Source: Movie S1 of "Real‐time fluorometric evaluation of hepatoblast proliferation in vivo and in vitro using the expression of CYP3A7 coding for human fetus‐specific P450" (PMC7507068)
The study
The authors put a red reporter, CYP3A7R, into mouse embryonic stem cells. DsRed replaces the coding region of human CYP3A7, a fetal-type liver P450 enzyme, so red is meant to mark hepatoblast-like cells (immature liver cells). They use the red signal to compare steps of a protocol that turns stem cells into such cells in a dish.

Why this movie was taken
It follows live cultures of the reporter cells during the hepatic-specification step, in 10 ng/ml BMP2 and 30 ng/ml FGF4, after earlier steps including Activin A. Red fluorescence is overlaid on a transmitted-light image, in one round field; the overall reddish tint covers the background too. The cells also carry EGFP, but no green is visible in the frames supplied. The label calls it an 18-hour time-lapse. The printed clock reads 01:50 in the first frame and 001:01:19 in the last; its units are not stated, and it is unsure whether both frames show the same field. Scale bar 110 µm.

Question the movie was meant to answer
How do red and non-red cells behave during BMP2/FGF4 treatment, in number, shape, position and brightness?

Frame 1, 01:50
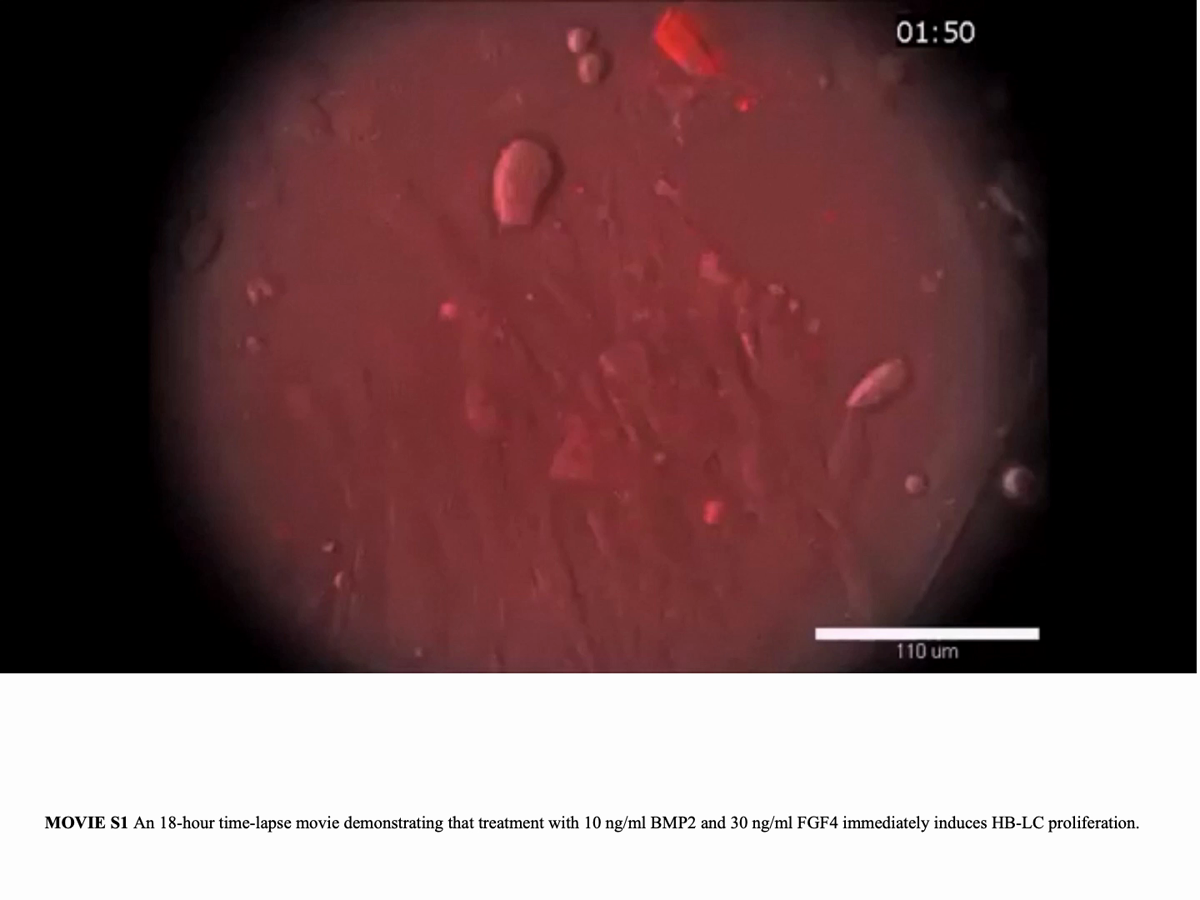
Stem-cell derivatives are being pushed toward a liver fate, and at this early point only a few appear to have switched on the hepatoblast reporter. In the embryo, BMP from the septum transversum and FGF from cardiac mesoderm act through SMAD and ERK signalling to turn foregut endoderm into hepatoblasts. Here BMP2 and FGF4 stand in for those tissues, after Activin A to favour endoderm. DsRed reports CYP3A7 regulatory activity, but probably with a lag, since the protein must mature and then persists.

The culture is mixed. Thin, elongated cells lie roughly parallel in a spread layer, bordering sparsely occupied substrate. Thicker pear- and spindle-shaped cells stand proud of it, probably less firmly spread, and small round cells could be dividing, detaching or dying. DsRed is strongest in an angular cell at the field's edge and a compact body within the layer, with a dimmer polygonal cell nearby; the smallest bright specks may be dying fragments. Because the tint covers the background too, only signal above the surroundings counts.

The test is whether DsRed-positive cells become more numerous, and whether by division, new reporter activation or migration. The caption claims proliferation, but this frame cannot show it.

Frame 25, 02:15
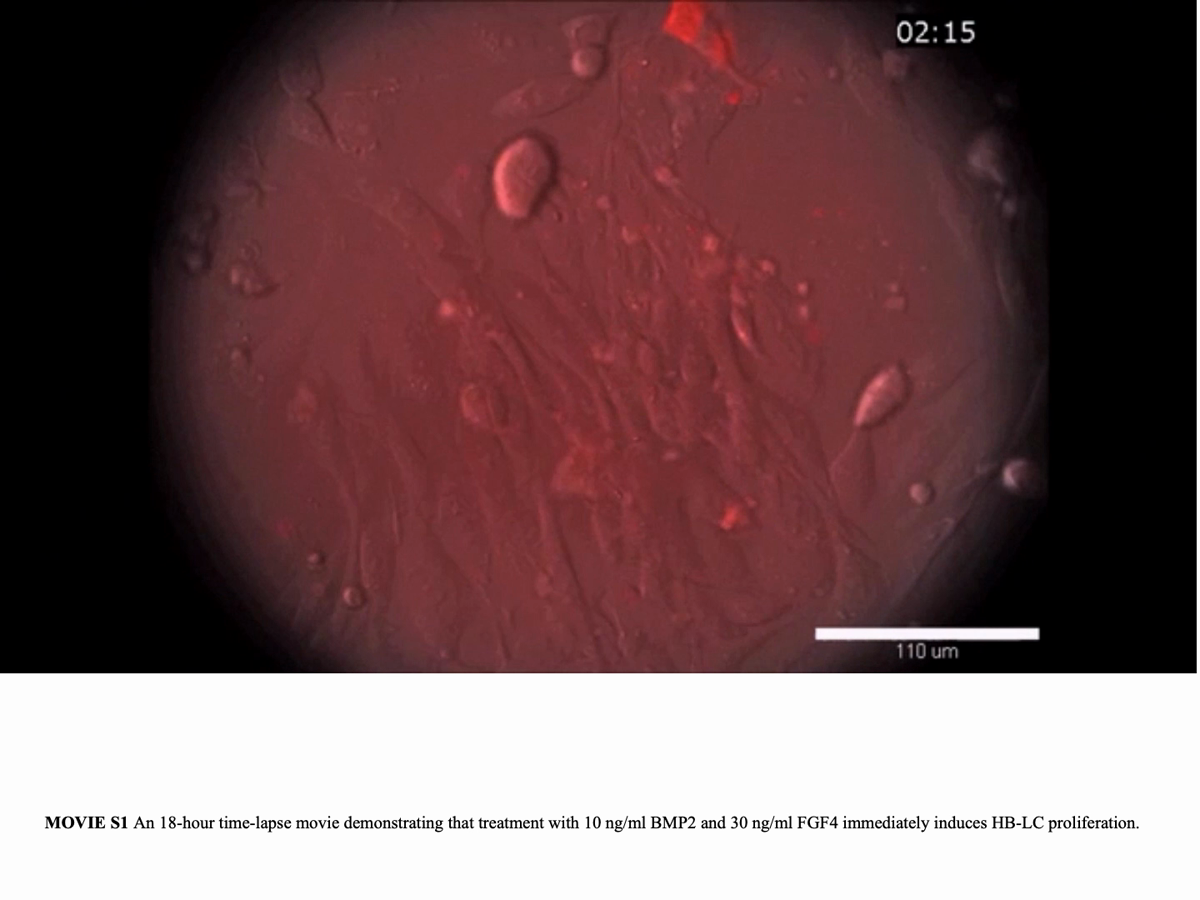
The cells are reshaping and shifting locally, with no clear gain in DsRed-positive cells. If the clock reads hours and minutes, this is 25 minutes, probably too short for newly switched-on DsRed to be made and mature. The brightest cell, the compact body and the dim polygonal cell all persist, so their signal probably reflects earlier expression. The compact body has moved slightly and turned from rounded to angular, which suggests a live cell changing its adhesions rather than inert debris.

The two thick cells have shortened and rounded, one losing its blunt base while the other keeps its narrow tail. Actomyosin contraction and weakening adhesion could do this, before mitosis or detachment, but neither cell divides here. One of the paired round cells broadens late, perhaps by spreading.

The substrate I called sparsely occupied holds thin, flat cells; sharper image detail, not growth, reveals them. Proliferation remains unshown.

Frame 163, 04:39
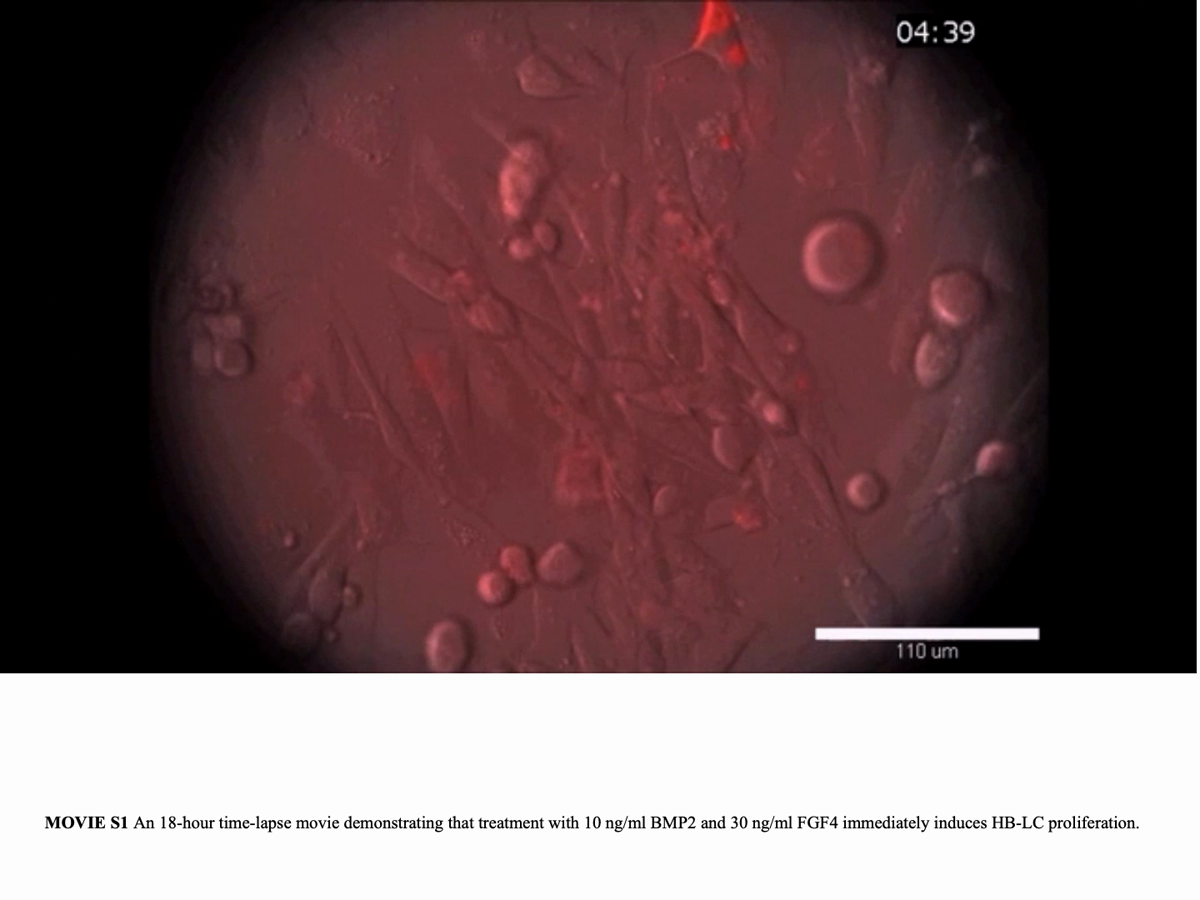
Proliferation now has direct evidence: cells throughout the culture are rounding up and several apparently divide, though the dividers are mostly weak or negative for DsRed. Single round cells give way to smaller pairs below the thick upper cell, beside the compact DsRed body and within the lower group. Such rounding fits mitosis, when cells loosen their adhesions and cortical tension rises; the pair near the compact body then re-spreads, as daughters do in early G1. One lower cell that split looks slightly redder, a possible but uncertain DsRed-positive division.

A very thin cell on the open substrate retracts into a ball about 37 µm wide, carrying a faint red fleck, and has not divided. The two original thick cells haven't either, which weakens my mitotic reading of their rounding.

The brightest DsRed cell narrows and the compact body flattens and dims, perhaps through spreading. A dim DsRed patch appears at the layer's left side by 02:53 and shifts roughly 30 µm within about 40 minutes. That is probably too quick for new DsRed to be made and mature, so a labelled cell moving or thickening there is likelier than new expression. FGF4 could drive this cycling through ERK, but no untreated culture is shown.

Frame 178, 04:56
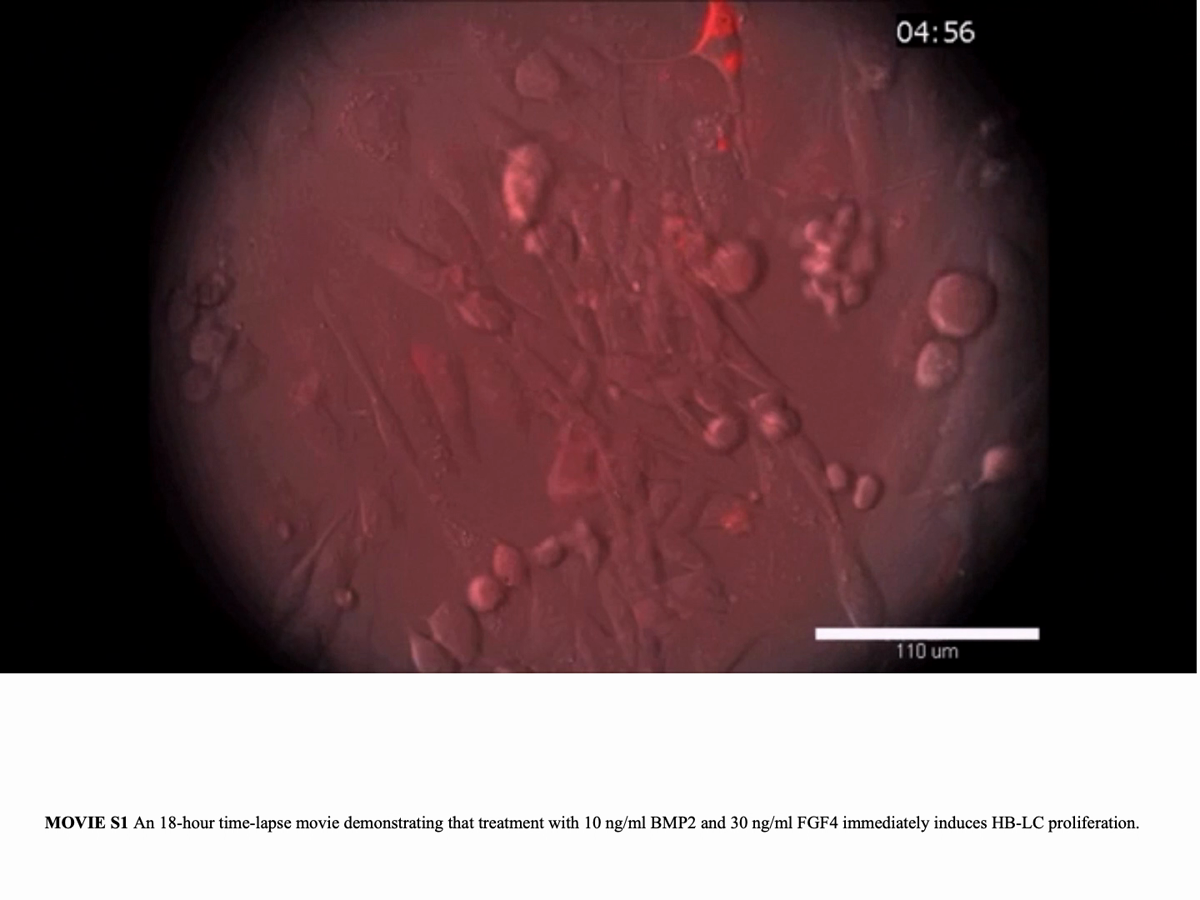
Division and violent blebbing now run side by side, and the blebbing could mean either death or division. The large ball on the open substrate bulges all round its edge, then within about 8 minutes (reading the clock as hours:minutes) becomes a cluster of blebs, with no daughters seen. Apoptosis would do this, when caspase-activated ROCK drives actomyosin contraction and the membrane lifts off the cortex. Cytokinesis in a weakly attached cell could too, because its cortex is also contracting, and no death or chromosome marker is shown.

Other cells clearly divide. A round cell beside the lower right margin of the layer splits into two in about 4 minutes, the speed of cytokinesis. One in the lower group and another at the layer's lower edge also split. Daughters in the lower group start re-spreading, as does the earlier pair below the thick cell.

A flat margin cell with a faint DsRed fleck thickens into a spindle, then rounds up higher along the layer; its fate is open. The brightest DsRed cells persist undivided, so cycling still belongs mainly to weak or negative cells.

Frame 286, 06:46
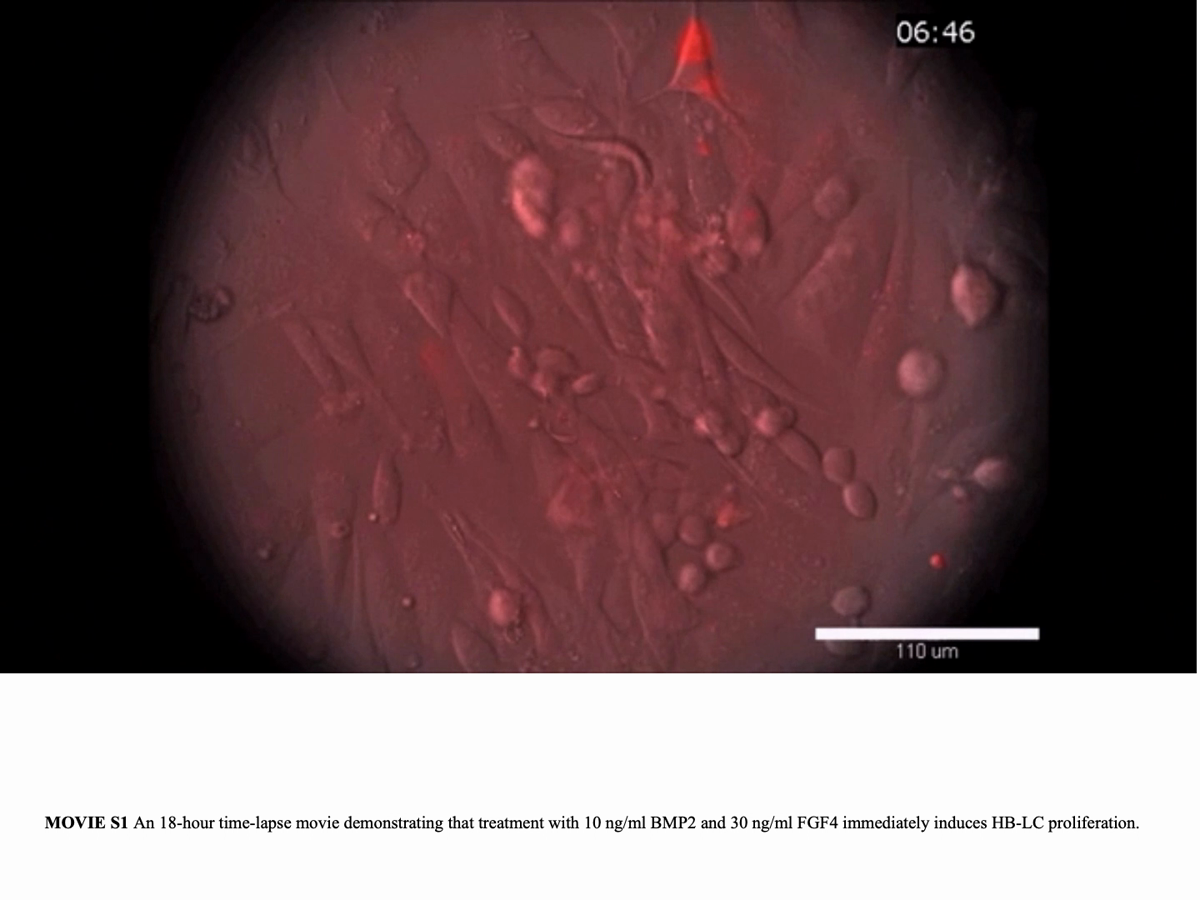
Division continues around cells that keep their DsRed signal but don't divide. Beside the compact DsRed body, two weakly labelled cells round up and split in quick succession, leaving four small round daughters still poorly spread at 06:46. A round cell in the middle of the layer also splits, and its daughters flatten within about 20–35 minutes (clock read as hours:minutes), fitting renewed adhesion in early G1.

The blebbing ball behaves more like a dividing cell than a dying one: its lobes flatten within about 20 minutes, two bodies appear, and flat cell material re-spreads on the open substrate. Cortical blebbing during division, caused by contraction while adhesion is weak, would explain this, though the daughters aren't cleanly traceable. The round cell at the layer's upper margin blebs similarly, leaving an oval cell beside a granular cluster, so its fate stays uncertain.

The brightest DsRed cell comes further into view and widens at its base without dividing. DsRed-positive cells don't clearly increase; the new bright speck near the edge is probably debris or a cell fragment.

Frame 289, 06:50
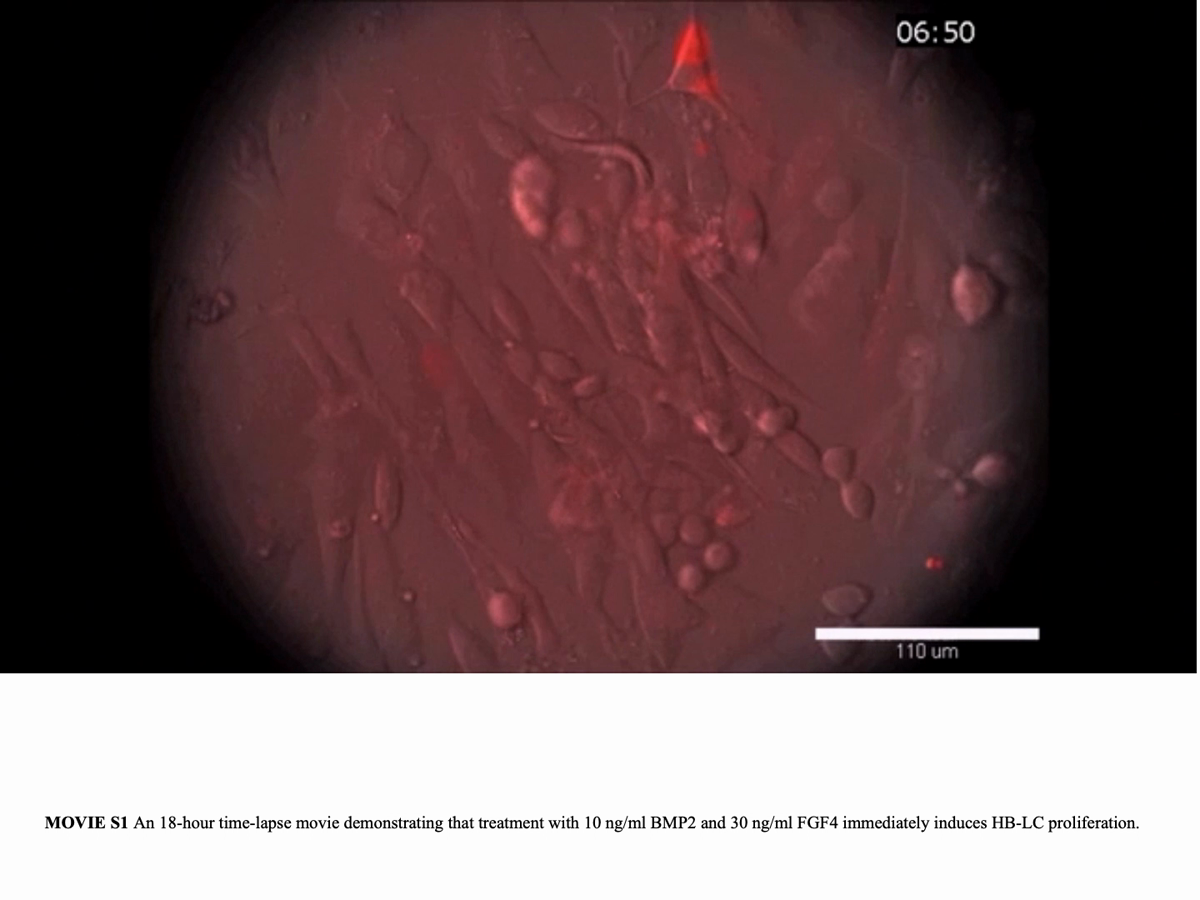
Adhesion seems to be what changes over these 4 minutes (if the clock is hours:minutes), with no new division clear. The large round cell near the layer's outer right side loses its smooth, thick profile, and only a faint granular disc remains. It may have detached, drifted out of focus, lysed or abruptly flattened; no daughters appear, so I wouldn't count it as a division. A broad flat cell between it and the layer looks narrower with a lumpy edge, probably retracting, though a small focus shift may exaggerate both changes.

In the middle of the layer, the clustered small cells lie flatter and less crowded, consistent with continued re-spreading after division. The four small daughters near the compact DsRed body stay rounded, as does the pair at the lower margin, so re-adhesion isn't synchronous.

The compact DsRed body looks dimmer and flatter, probably because its DsRed lies in a thinner layer; reporter loss needn't be involved. The brightest cell persists undivided, and no new DsRed-positive cell is clear.

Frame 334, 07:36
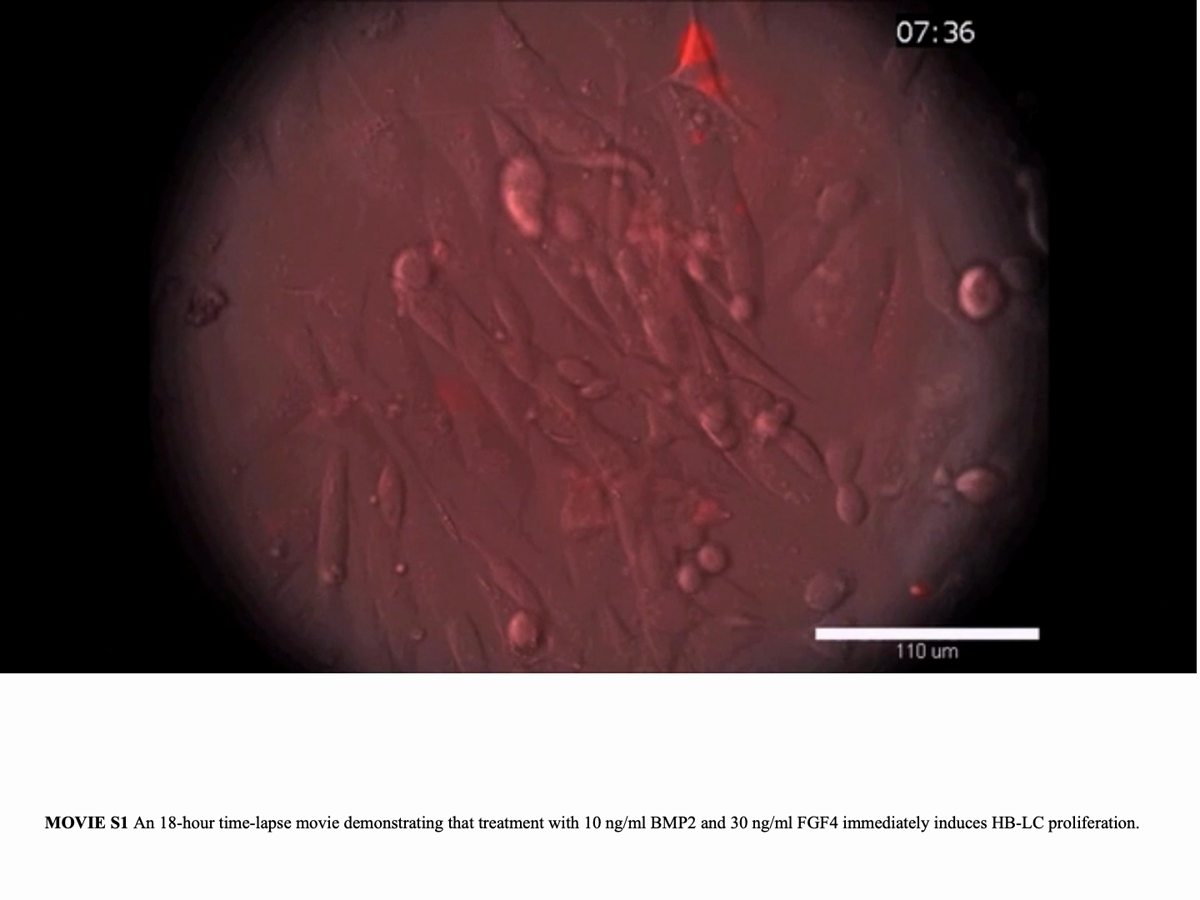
Re-adhesion dominates this interval, with no new division clear. The faint granular disc beyond the layer's right side spreads into a broad, thin sheet, mostly by 07:11. The smooth round cell I thought might have detached or lysed more likely flattened abruptly. The lumpy cell beside it also broadens again, so its narrowing was reversible. Such spreading probably combines integrin attachment with actin-driven protrusion.

Of the four daughters beside the compact DsRed body, the two nearest it flatten one after the other, leaving the other two round at 07:36. Sisters and neighbours evidently re-attach at different times after mitosis.

Meanwhile, a cell at the layer's left side balls up between about 06:58 and 07:11, and a thick cell at the far right edge becomes smoothly round. Either could be entering mitosis, but neither divides. The compact DsRed body turns angular, consistent with renewed anchoring, and the brightest cell persists undivided. No new DsRed-positive cell is clear.

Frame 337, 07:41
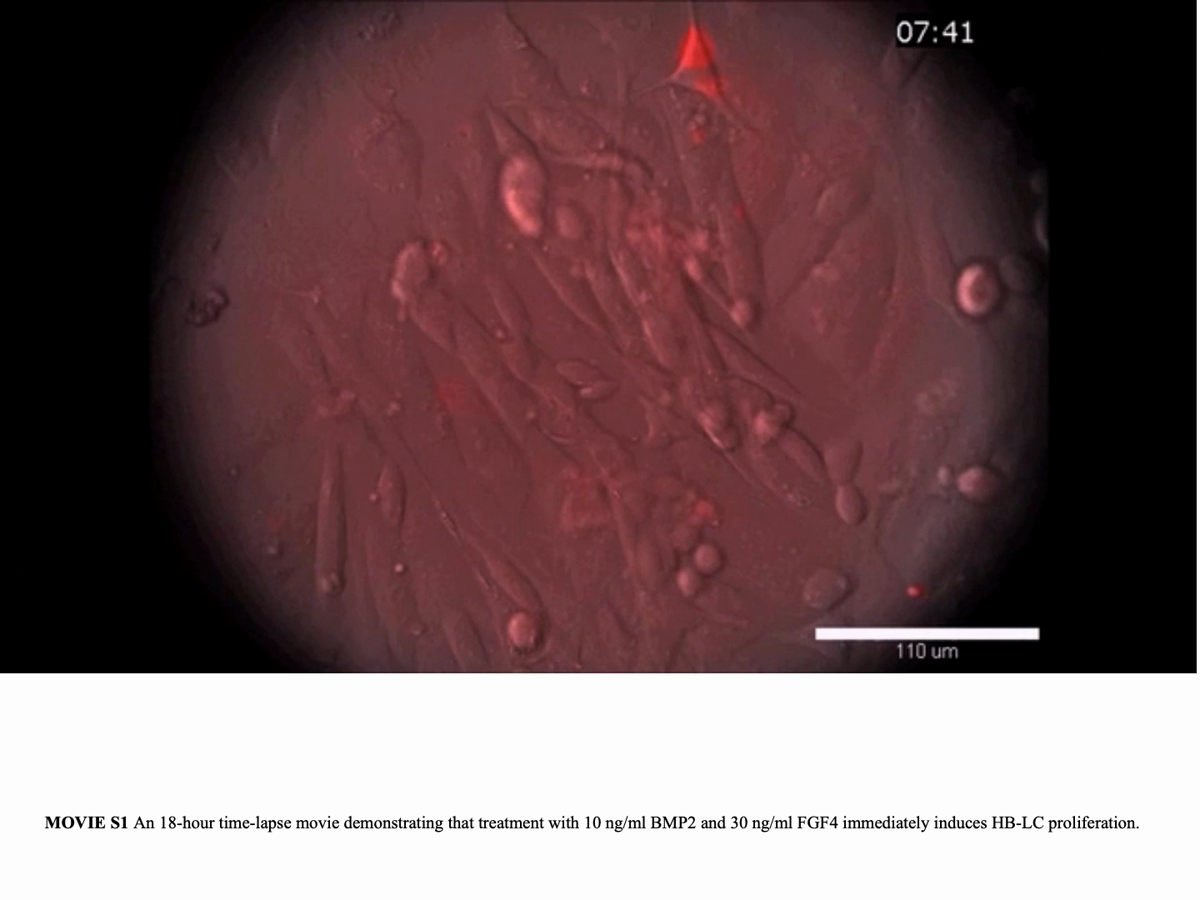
The cell that balled up at the layer's left side is now changing shape: over these 5 minutes (if the clock is hours:minutes) its smooth round body becomes a longer, lobed one. It could be elongating in anaphase or bulging as its cortex contracts, but no furrow or separate daughters are visible, so I wouldn't count a division. The round cell at the far right edge also stays single, so its rounding remains unexplained.

Adhesion still fluctuates. The compact DsRed body loses its pointed outline and draws in, so the anchoring I inferred at 07:36 was short-lived, while the two round daughters beside it remain unspread. A flat granular cell above the layer's left side gains a clearer outline, perhaps by retracting, though a slight focus shift could contribute.

The dim elongated DsRed patch persists but looks smaller and weaker, giving no support for rising expression there. The brightest cell remains undivided, and no new DsRed-positive cell is clear.

